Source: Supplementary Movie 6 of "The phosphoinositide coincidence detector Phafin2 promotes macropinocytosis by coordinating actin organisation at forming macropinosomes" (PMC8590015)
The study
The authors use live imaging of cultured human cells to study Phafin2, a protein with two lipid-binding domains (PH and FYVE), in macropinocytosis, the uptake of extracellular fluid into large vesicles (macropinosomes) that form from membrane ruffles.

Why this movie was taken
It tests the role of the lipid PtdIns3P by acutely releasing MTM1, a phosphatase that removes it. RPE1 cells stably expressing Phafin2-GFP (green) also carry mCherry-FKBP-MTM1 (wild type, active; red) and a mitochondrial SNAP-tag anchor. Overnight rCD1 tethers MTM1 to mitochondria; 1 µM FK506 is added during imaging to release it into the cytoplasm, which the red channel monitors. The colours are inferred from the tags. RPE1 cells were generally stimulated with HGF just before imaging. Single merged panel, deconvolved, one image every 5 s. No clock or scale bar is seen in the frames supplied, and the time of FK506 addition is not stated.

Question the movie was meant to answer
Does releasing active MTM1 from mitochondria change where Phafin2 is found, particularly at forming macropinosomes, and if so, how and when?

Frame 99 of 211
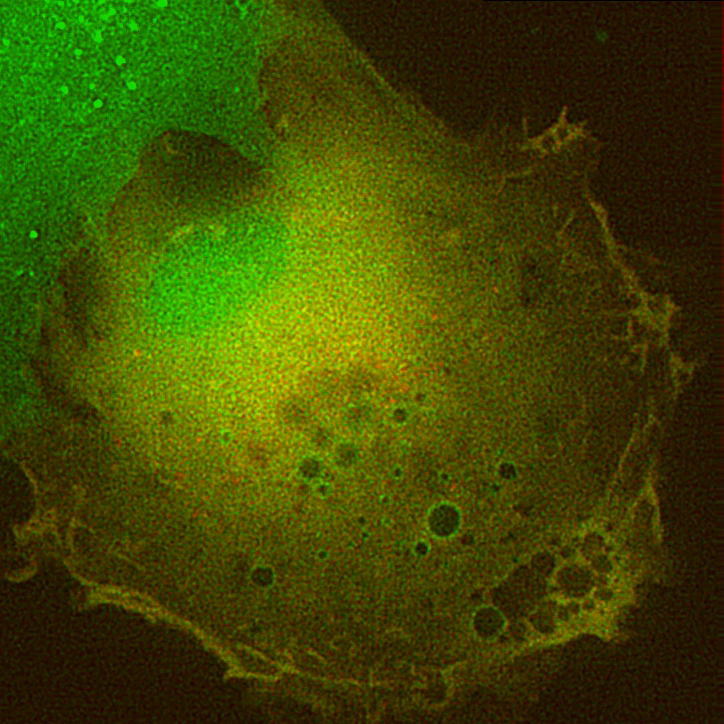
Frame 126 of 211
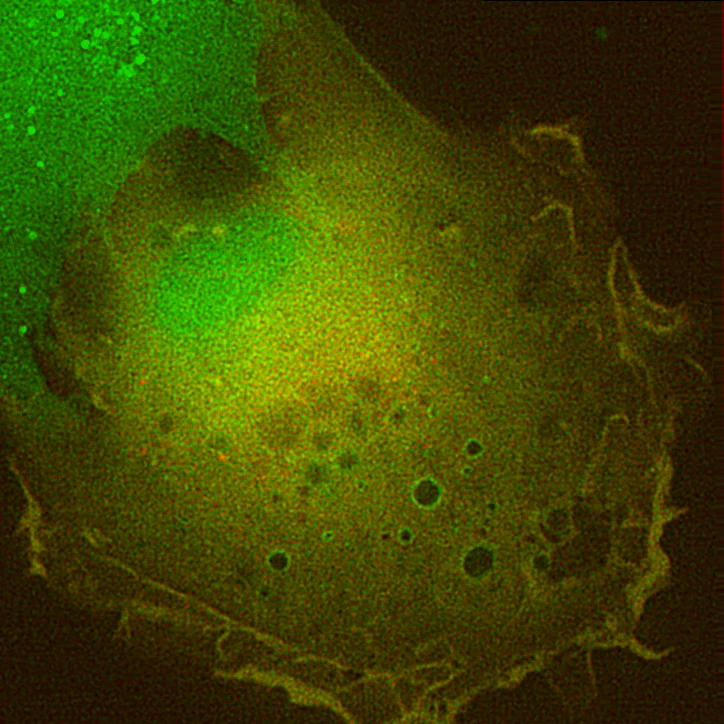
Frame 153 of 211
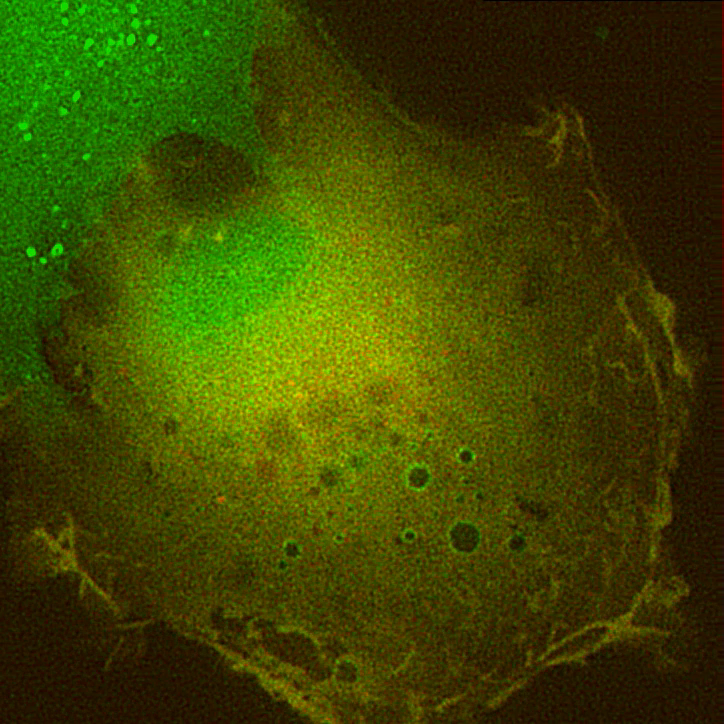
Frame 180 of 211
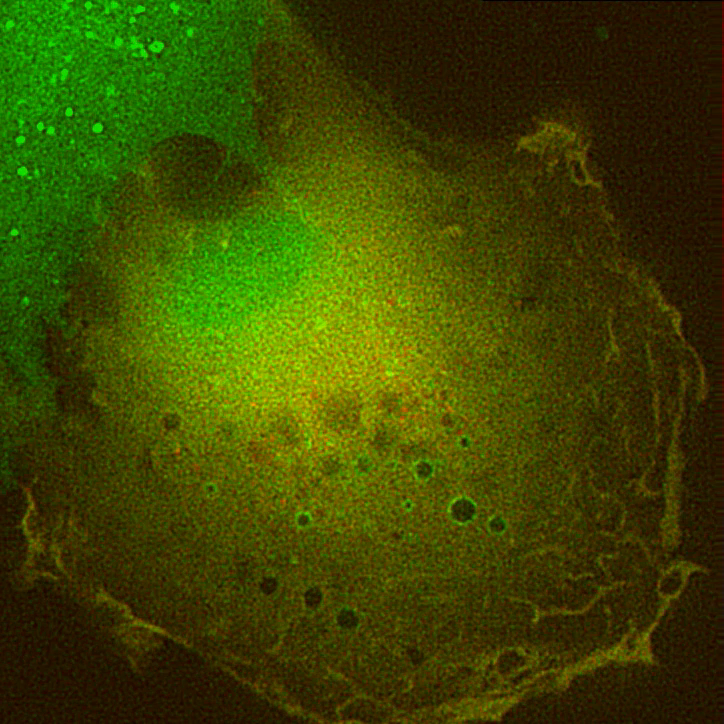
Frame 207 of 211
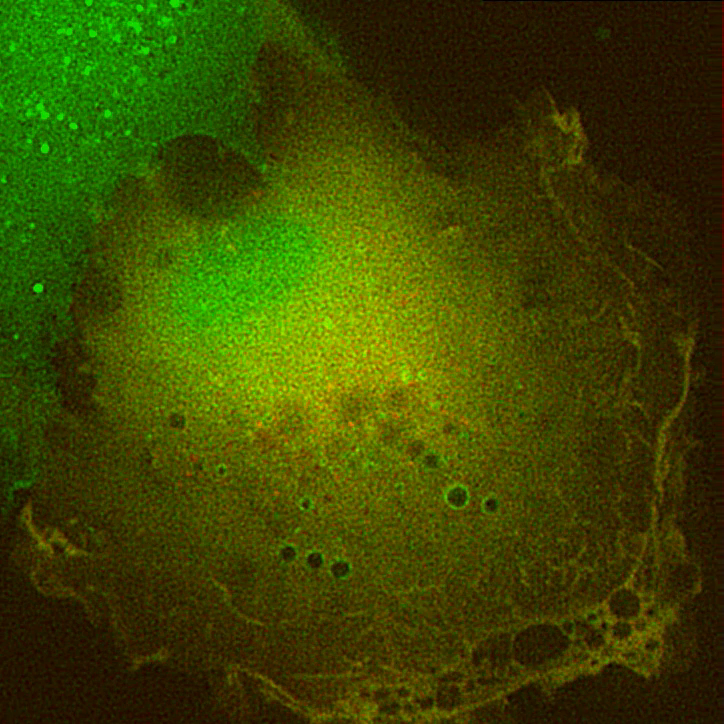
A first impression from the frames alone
Macropinosomes sharing one cytoplasm follow separate Phafin2 coat histories under free MTM1. Seen: with mCherry-MTM1 evenly cytoplasmic, two vacuoles touch and fuse (about frames 86-89) into one with a bright continuous Phafin2 ring that lasts minutes, while deep vacuoles a short distance inward become almost bare. Later the fused vacuole loses most of its coat while its larger neighbour stays brightly ringed. A freely diffusing phosphatase should reach all of them. Inference: each vacuole sets its own balance of Vps34 supply against MTM1 removal, perhaps with a positive feedback that makes the coat switch-like, or Phafin2 binding shields PtdIns3P from MTM1. Selection of a few long-lived rings in one cell is a caution.

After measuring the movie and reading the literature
Vesicles still gain coats after lipid-removing enzyme release
In one cell, after a lipid-removing enzyme was freed, 10 of 16 larger outer vesicles still slowly gained a denser Phafin2 coat while deep older-looking ones gained none, which fits vesicles being at different stages of a known maturation course.

What was not tested comes first. This is one cell and one plane. Vesicle ages, PtdIns3P itself and Vps34 activity were not measured, and no second active-MTM1 movie exists among those listed.

The observation holds. With MTM1 free in the cytoplasm, macropinosomes seen at the same moment carry different amounts of Phafin2. The rings are not deconvolution edges, because red MTM1 outlines the same holes without rings. Two unequally coated vacuoles fuse at frames 86-89 and the product stays ringed for about six minutes. Its ring falls from 1.31 to 1.09 at frames 191-199 with steady red hole contrast, while neighbour B is bright. B, however, had itself been nearly bare at frames 104-127.

To avoid choosing ringed vesicles, I selected and tracked holes in red alone. Of the 16 larger outer tracks, coat density rose in 10, was flat in 5 and fell in 1. None of 5 inner tracks rose. Two of the 16 are the fusing parents. This fits the paper's second phase, a gradual gain over minutes that permits fusion and needs Vps34. A mixture of stages is also visible before MTM1 release. Asynchronous maturation is therefore my leading reading, at about 60%; age as the ordering variable remains inference.

Several results count against a simple version. Total coat, density times radius squared, rose in only 6 of 16, was flat in 7 and fell in 3, and among seven hand-seeded rising tracks only C and F1 clearly gained total coat. Much of the late brightness may be the same coat on a shrinking vesicle. Some vesicles stayed bare, A dipped and recovered, and D4 and D5 lost coat more slowly than D1. These last cases leave a small opening for vesicle-specific balance. A switch is not supported: two components beat one by a BIC of only 2, with no gap in the values. Shielding is untested.

Free MTM1 probably does act: D1 lost most of its ring within about a minute, in step with release and with steady hole contrast. That cause is inferred, since Movie 7 was compared only by eye.

The paper reports that overexpressed MTM1 removed both phases, and cites this movie only for depletion from forming macropinosomes. Later coats after acute release are not mentioned in the passages I read. Its Fig 3n still leaves about 30% of events localized, so incomplete removal is unsurprising. Kinase-phosphatase timing of PtdIns3P is known on worm phagosomes. I score this as a new case of known maturation behaviour.

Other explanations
1. Concentration by shrinkage as the main cause of rising density, about 20%. For: total coat flat or falling in 10 of 16; E and G area slopes include zero. Against: 6 of 16 rose in total; F1 0.09 to 0.40. It does not explain loss from A and D1.
2. Focal-plane effect as main cause, about 8%. For: single plane; pooled coat excess correlates with hole contrast (rho -0.58, 86 non-independent windows); D3's hole filled. Against: green changed with steady red hole in A (191-211), B (134-194) and D1 (62-76).
3. Vesicle-specific supply against removal beyond age, about 8%. For: D1 versus D5; A dip and recovery. Against: few vesicles; size confounded; age unmeasured.
4. Positive-feedback switch, about 2%. Bimodality test run: BIC -203.9 for one component, -206.0 for two, -190.8 for three (148 non-independent values). The difference of 2 is slight and the histogram has no gap. Not supported, not excluded.
5. Phafin2 shielding PtdIns3P, about 2%. For: D5. Against: coated D1 lost coat quickly. Untested.
6. Deconvolution edge ringing, below 1% for bright rings; it can set the floor near 0.1 excess.

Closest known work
Nearest: PMC8590015 (source; opened). Same: gradual second Phafin2 coat, fusion in that phase, Vps34 dependence, MTM1 opposition. Left as new: per-vesicle coats under released MTM1, in one cell.
PMC3260314 (opened, passages). Same: opposed PI 3-kinases and MTM-1 time phagosomal PtdIns3P. Differs: worm apoptotic-cell phagosomes, mtm-1 loss, 2xFYVE.
PMC8325962 (opened, passages). Same: Vps34-dependent Phafin2 on RPE-1 macropinosomes. Differs: JIP4 and tubulation; no MTM1 passage returned.
PMC9203271 (not opened, abstract opening only). Macropinosome shrinkage in macrophages.
PMC8946653 (not opened, abstract opening only). FYVE probes leave after Vps34 inhibition.

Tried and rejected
My earlier statement that every followed outer vesicle gained coat is withdrawn: those seeds were picked by eye, mostly on ringed vesicles. The red-only sample gives 10 of 16. A1's slope interval touches zero and A2's includes zero.
Checks gave no output; a check returned noise maxima; a check's printout was cut off, so its summary was recomputed in a check.
Pre-release tracks P3-P5 drifted and P2 jumped, so no rate comparison.
Interior bright-pixel index is contaminated by mitochondrial signal before release and not used.
A surviving first pulse on B at frames 84-103 (green/red ring 1.17-1.25) is confounded by crowded ruffle membrane; not claimed.
Small holes (10 tracks) are near resolution and mostly flat.

